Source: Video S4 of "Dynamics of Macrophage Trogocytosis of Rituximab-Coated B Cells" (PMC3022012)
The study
The authors use live microscopy and flow cytometry to study how macrophages interact in real time with antibody-coated B cells, and what happens to the antibody. The macrophages are RAW264.7 (RAW), an adherent mouse line carrying Fc gamma receptors; the targets are Ramos cells, a human Burkitt's lymphoma B cell line about 12 µm across, coated with the anti-CD20 antibody rituximab.

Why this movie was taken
It is one of the live recordings of untreated cells; no inhibitor is mentioned. RAW cells were grown overnight on cover glass, and coated Ramos cells were laid over them at 37°C. Green is rituximab labelled with Alexa Fluor 488, bound to the Ramos cells at the start; RAW cells carry no label of their own. The grey image appears to be transmitted light. Single panel. Frames every 30 s, 60 frames, total 30 min; the delay between adding Ramos cells and the first frame is not stated. Red scale bar 10 µm. No clock is printed.

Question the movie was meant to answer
How do the two cell types behave towards each other, and where is the labelled antibody over time?

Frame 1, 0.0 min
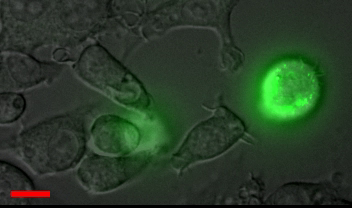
Rituximab is the bridge in this system: its Fab arms grip CD20 on the Ramos B cell, leaving its Fc tails exposed for the Fc gamma receptors of RAW macrophages. In other work, RAW cells meeting antibody-coated targets either engulf them whole or bite off small labelled pieces of their surface by trogocytosis, and uptake depends on Fc gamma receptor engagement (PMC12716991). Because only the antibody is labelled, its signal appearing on or in a RAW cell would report transfer, and the movie can test which route is taken.

At this moment one round, heavily coated Ramos cell sits free of its neighbours and is already polarised. Its rituximab forms a dense crescent on the side toward the macrophages, while fine membrane spikes and scattered clusters mark the opposite side. Another recording from this experiment shows a lone coated Ramos cell doing the same, with antibody at one pole (the uropod) and protrusions at the other. The crescent therefore probably arose without macrophage contact, though part of the glow is out-of-focus membrane. The nearest RAW cells are spread and attached; one extends a broad-tipped arm and another bears thin spikes near the target, but neither visibly touches it.

A weaker, diffuse signal already lies among a cluster of RAW cells. It may be a second coated target, perhaps already engaged and lying out of focus; one frame cannot show whether antibody has been transferred there.

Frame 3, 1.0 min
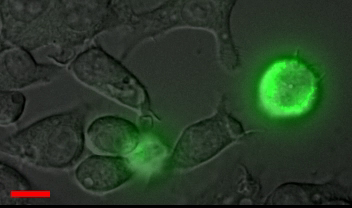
The diffuse rituximab signal among the clustered RAW cells behaves like a separate, loosely held object, probably a second coated Ramos cell lying out of focus. It shifts several micrometres in the first half minute, then stays wedged between the macrophages, while the neighbouring RAW bodies barely travel. This makes antibody already spread through a RAW cell less likely, though either RAW pulling or drift of a weakly tethered cell could have moved it. By 1 min the RAW cell above has pushed a small looped ruffle and a thin spike toward it, the kind of actin-driven probing that lets Fc receptors find antibody.

Near the bright Ramos cell, the other RAW cell's short spikes give way to one longer, thinner process, while the broad-tipped arm narrows. Such fast turnover suggests ongoing surface sampling; directed attraction is not shown. Neither visibly touches the target, which keeps its dense crescent and strong rim, and no antibody transfer is evident.

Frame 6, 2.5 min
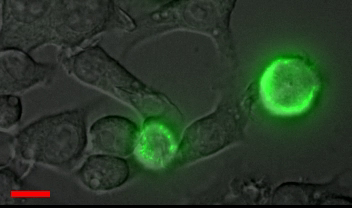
A RAW macrophage sweeps a ruffle over the second coated target, but no phagocytic cup has formed. By 1.5 min fold-like edges run from the looped ruffle of the upper RAW cell across the target. By 2.5 min these folds no longer cross it: the macrophage's sheet lies beside the target, with a thin trailing edge and a pale rounded bulge abutting the target's upper side. This fits brief actin-driven probing; whether Fc receptors triggered it cannot be told, because macrophages also ruffle without antibody.

The diffuse signal resolves into a round body about 11 µm wide, confirming a whole Ramos-sized cell. Its rituximab forms discrete clusters around the rim, probably antibody-CD20 patches. The neighbouring RAW cells stay about equally sharp while the target sharpens, so the target itself seems to sink into the focal plane, by settling or by being drawn down, though a small focus change may contribute.

Beside the bright Ramos cell, the lower RAW cell replaces its spike with a ruffled edge that nearly meets the rim by 2.5 min. That target stays round and strongly coated, and no clear antibody transfer is visible in either RAW cell.

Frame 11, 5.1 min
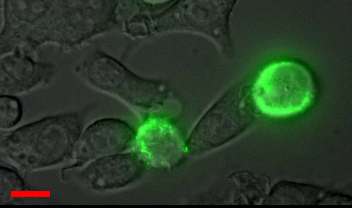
The macrophages are in close contact with both targets, and the antibody is reorganising there rather than the targets being swallowed. On the second Ramos cell, fine rituximab clusters merge into coarser patches, mostly along the sides touching the upper and left RAW cells, while the free lower side dims. From 3.6 min, bright puncta gather where this target meets the lower RAW cell, and by 5.1 min the edge there is drawn into a labelled point. Fc receptors probably trap and pull antibody-CD20 complexes here, an early step toward trogocytosis, but transfer into a RAW cell is unproven. The trailing edge of the upper RAW cell's sheet withdraws by 3.6 min, while its pale rounded bulge stays beside the target, so there is still no engulfment.

The same lower RAW cell stretches its opposite end to the brighter target. Its ruffles overlap the rim by 4.6 min, and the antibody crescent is interrupted there at 5.1 min. Local antibody displacement or clustering is likely, though overlying membrane could contribute. That target has shifted between 1 and 2 µm toward the macrophage, consistent with gentle pulling, although Ramos cells also move on their own.

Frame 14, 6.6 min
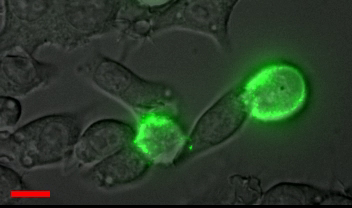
The lower RAW macrophage now touches both Ramos cells, and both deform at its contacts without being engulfed. The brighter target, nearly round at 5.1 min, moves about 2 µm toward it and by 6.6 min tapers to a blunt point at the contact, while the macrophage's ruffles shorten. Contractile pulling through Fc receptor-rituximab-CD20 links would explain this. The Ramos cell could also contribute, because the taper forms on its antibody-rich pole, and lone coated Ramos cells in the same experiment elongate and constrict without a macrophage. The gap in the antibody crescent widens and fills with granular puncta reaching the macrophage edge by 6.1–6.6 min. This supports antibody being gathered into clusters at the contact, more than membrane simply covering it.

The second target becomes angular, with corners drawn toward its RAW neighbours, while rituximab stays concentrated on its upper and left contact sides and its lower side remains dim. Where it meets the lower RAW cell, one punctum sits apart from the target by 6.6 min, over the macrophage's edge. This is the best sign of trogocytosis so far, though a thin membrane tether could still connect it, and uptake into the RAW cell is not shown.

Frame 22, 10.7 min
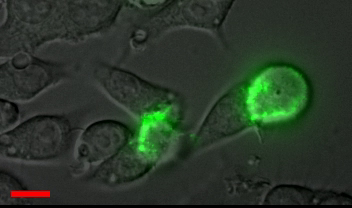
Rituximab is concentrating at the macrophage contacts on both Ramos cells, and neither is engulfed. On the brighter target, the gap I described at the contact proves transient: by about 8 min granular clusters fill it, and by 10.7 min they form a dense band facing the macrophage. The blunt point broadens into a flatter contact face, though the cell stays slightly oval, so the contact has probably widened and the sharp local pull has eased.

Since 6.6 min the coat on its far rim has dimmed by about a quarter while the contact rim has hardly changed. Total signal falls too, so bleaching or focus contributes, but uniform fading would not spare the contact. Fc receptors probably trap antibody-CD20 complexes diffusing through the B-cell membrane. The Ramos cell's own capping may help, because lone coated Ramos cells also gather rituximab at one pole. Fine puncta now lie over the RAW edge, suggesting that trogocytosis is starting here too.

The second target's antibody gathers into a thick band along its upper and left contacts, with streaks reaching over the upper RAW cell; its opposite side is almost bare. The separated puncta stay with the lower RAW cell's tip as a gap opens from the target. This strengthens the case for transfer, but whether they are internalised or surface-bound remains unresolved.

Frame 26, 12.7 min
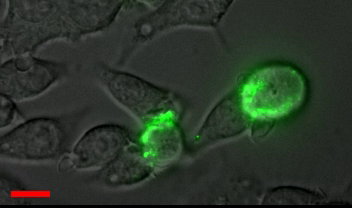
The second Ramos cell is rounding up while much of its rituximab stays anchored at the macrophage contacts, as expected if Fc receptors hold the antibody as the B-cell body relaxes. Its free side becomes smooth and almost bare. The contact band splits into a dense strip along the upper RAW cell, a patch and a separate punctum on the left. By 12.2–12.7 min, the strip partly separates from the target's own rim and extends over the RAW edge. This fits antibody-bearing membrane being pulled off by trogocytosis, although overlapping cells could look similar.

The detached puncta stay with the lower RAW cell's tip and sharpen into one compact spot, with no visible link to the target. Clustering or early uptake is possible, as is a change in focus.

At its other end, that macrophage raises looped ruffles on both flanks of the brighter target by 12.7 min, while the target becomes slightly more oval and shifts by about 1 µm or less, with no clear direction. The ruffles show renewed actin activity but cover only the contact's margins, so this is not engulfment. Whether antibody triggers them is unclear, because macrophages also ruffle constitutively in other work (PMC4823870).

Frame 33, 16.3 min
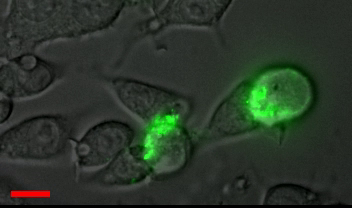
Both Ramos cells keep losing rituximab from their free surfaces as it consolidates at the macrophage contacts, and neither is engulfed. On the second target, the split patches I described at 12.7 min rejoin into one granular band, with grains lying over the upper RAW cell's edge. From 13.2 min, small puncta appear along the far lower margin of the neighbouring lower-left RAW cell, several micrometres from the band. They persist faintly to 16.3 min and probably mark a further site of trogocytosis, although surface-bound fragments would look the same.

The isolated spot at the other macrophage's tip blurs from 13.7 min and nearly disappears. Dispersal or movement out of focus is likely; Alexa 488 is fairly acid-resistant, so fading alone does not show uptake into acidic compartments.

That macrophage's ruffles beside the brighter target collapse to one spike, so the renewed actin activity was transient. The antibody still condenses into a patch facing it, and the pair shifts together by about 2 µm, consistent with firm attachment.

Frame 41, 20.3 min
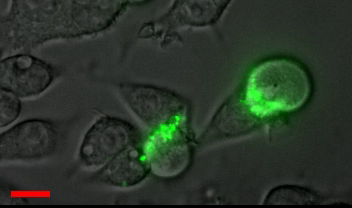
The macrophages are now separating the clustered antibody from the second Ramos cell, while that cell stays whole and outside them. Its contact band breaks into discrete grains: from 17.8 min some project over the upper RAW cell, and by 19.8–20.3 min they form a short chain reaching into that cell's outline as the target's smooth, nearly bare surface enlarges. At the lower-left RAW cell, one compact rituximab punctum protrudes at the contact, and the faint marginal puncta give way to a single small spot well away from the target. This strengthens the case for trogocytosis, although surface-held and internalised fragments still look alike.

The brighter target shifts about 2.5 µm but stays attached, and its antibody patch remains turned toward its macrophage, with fine puncta over the RAW edge. This fits anchoring of rituximab by Fc receptors.

A RAW cell touching neither target also raises and remodels large ruffles, so ruffling beside the targets need not be a response to their antibody. It is not a clean antibody-free comparison, however, because a third, faintly labelled round cell has appeared beside it at the edge of the field.

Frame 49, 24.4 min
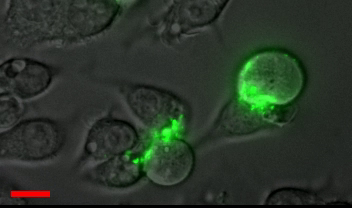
The second Ramos cell is being left as a smooth, nearly bare sphere while its clustered rituximab stays with the macrophages, the pattern expected of trogocytosis. As this target rounds up, by 23.9–24.4 min most of the grains lie beyond its rim, over the upper RAW cell. The single punctum at the lower-left RAW cell becomes a short chain reaching over that cell, with a little antibody still bridging the contact. Fc receptors probably keep hold of antibody-CD20 complexes as target membrane tears away, but internalisation is still unproven. The faint marginal spot fades, so it adds little evidence.

The brighter Ramos cell lags behind: its free rim keeps a thin coat, but its contact patch sends grains farther over its macrophage by 23.9–24.4 min. From 21.9 min that macrophage folds its edge into a rounded ruffle with vacuole-like compartments beside the contact. They carry little antibody and do not surround the target, so ordinary ruffling or macropinocytosis is more likely than engulfment.

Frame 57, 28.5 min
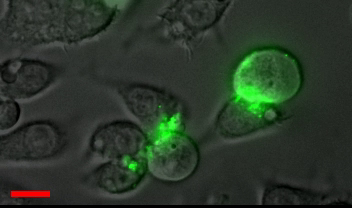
The macrophages hold rituximab fragments that are losing their connection to the second Ramos cell, while both Ramos cells remain whole and outside them, which is the clearest support yet for trogocytosis. In the lower-left RAW cell, the bright bridge to the target thins to grains from 25.4 min and the chain condenses into a compact cluster from 25.9 min. By 28.5 min this cluster lies about 4 µm from the target's rim, beside a pale vacuole, with the bridge gone. It is no deeper than the chain's outer end at 24.4 min, which already lay about 4 µm away, so the change is detachment and gathering of fragments; transport further into the cell is not shown.

In the upper RAW cell, one small punctum emerges from the cluster at 27.5 min and moves about 1.5 µm away from the contact by 28.5 min. That could be a vesicle being carried inward, although a fragment moving over the surface could look the same, and the second target's altered internal contrast suggests that focus changed too.

The brighter Ramos cell still follows the same course more slowly. It stays attached and broadens slightly, with more puncta over its macrophage but a substantial coat remaining. That macrophage's large ruffle collapses to a spike and a pale, vesicle-like body without obvious antibody, which again argues against engulfment.

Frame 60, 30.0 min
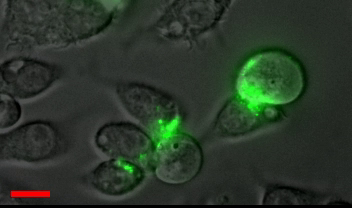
The macrophages keep their rituximab as they and the second Ramos cell draw apart, so the antibody now goes with them rather than with the target. The target's outline shifts about 1.5 µm away while the lower-left RAW cell pulls back about 1 µm, and a gap opens along much of their contact. The antibody cluster travels back with that macrophage, against the target's movement, which shows that it is held by the RAW cell. Grains that lay at the target's rim at 28.5 min sit about 3 µm off it by 29.5–30.0 min, with only hazy signal between, probably stretched or torn membrane. The dense patch over the upper RAW cell also stays in place, condensing into a streak.

Where the held antibody lies is still unclear: the lower-left cluster spreads into a row along that cell's margin, and the upper cell's isolated punctum dims and drifts slightly back without moving further inward, so surface-bound antibody remains possible.

The brighter Ramos cell stays tethered and strongly coated at its contact. Over 30 min, neither target is engulfed; transfer by trogocytosis fits best, at a different pace in each pair.

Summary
Rituximab links CD20 on Ramos B cells to Fc gamma receptors on RAW macrophages. At 0 min one target is free, heavily coated and already polarised, with its antibody crescent facing the macrophages; a second lies out of focus among RAW cells. Ruffle folds briefly cross the second target at 1.5–2.0 min without engulfing it. By 5.1 min one macrophage touches both targets with opposite ends, and both targets deform at the contacts, probably through pulling and partly through the Ramos cells' own shape changes. Between 5 and 13 min rituximab coarsens into patches at the contacts while free surfaces dim. On the brighter target the contact-to-far-rim signal ratio rises from about 1.9 at 5.1 min to 2.7 at 12.7 min and 4.3 at 20.3 min. Total signal falls about a quarter by 10.7 min and then levels off, so bleaching and focus contribute but cannot explain the redistribution. Fc receptors probably trap mobile antibody-CD20 complexes, and the capping that lone Ramos cells also show may add to it. One punctum remains at the shared macrophage's tip by 12.7 min after the second target separates from it. From 17.8 to 24.4 min grains spread from that target over neighbouring RAW cells. By 30 min it is nearly bare and partly separated, leaving clusters with them. The brighter target follows more slowly, remaining attached and coated most heavily at its contact. Both stay whole.

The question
The movie answers partly. RAW cells contact, hold and probably deform the coated targets but engulf neither; the Ramos cells stay outside them. Labelled antibody starts around the targets (0 min), gathers at contacts (5.1–12.7 min), and then appears as grains and clusters over RAW cells (20.3–30.0 min). The isolated punctum at 12.7 min and the cluster that withdraws with its macrophage as the target moves the other way (28.5–30.0 min) are the best evidence of transfer, which fits trogocytosis. Target membrane and CD20 are unlabelled, so their transfer with antibody is not shown. A single plane with shifting focus cannot separate internalised from surface-bound antibody, and two targets cannot give a frequency. Why biting is favoured is not tested here; in other work low cortical tension in the target favours trogocytosis over phagocytosis (PMC12716991).

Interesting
1. The second target, touching several macrophages, loses its visible coat faster than the brighter one, held by one. Contact number may set the rate, but starting coat and contact time also differ. Confidence is low; isolated pairs and clusters with known contact times could be compared using whole-cell fluorescence.

2. The shared macrophage keeps a punctum after releasing the second target (12.7 min) while still gripping the other. One macrophage may strip several targets, with separate contacts behaving independently. Another recording from this experiment shows one RAW cell holding several coated Ramos cells. Retention is fairly clear, serial stripping speculative; differently labelled targets and long 3D imaging would test it.

3. Large ruffles and vacuole-like compartments form beside the brighter target without engulfing it, and a RAW cell touching neither target also ruffles (20.3 min). Ruffling may therefore be constitutive macropinocytosis, known in macrophages (PMC4823870) and partly independent of Fc receptors. Confidence is low to moderate, because a third, faintly labelled round cell lies at the field edge beside that RAW cell. Fc-receptor blockade, uncoated targets and a fluid-phase dextran would separate these. Fc blockade should stop antibody transfer but spare constitutive ruffles.

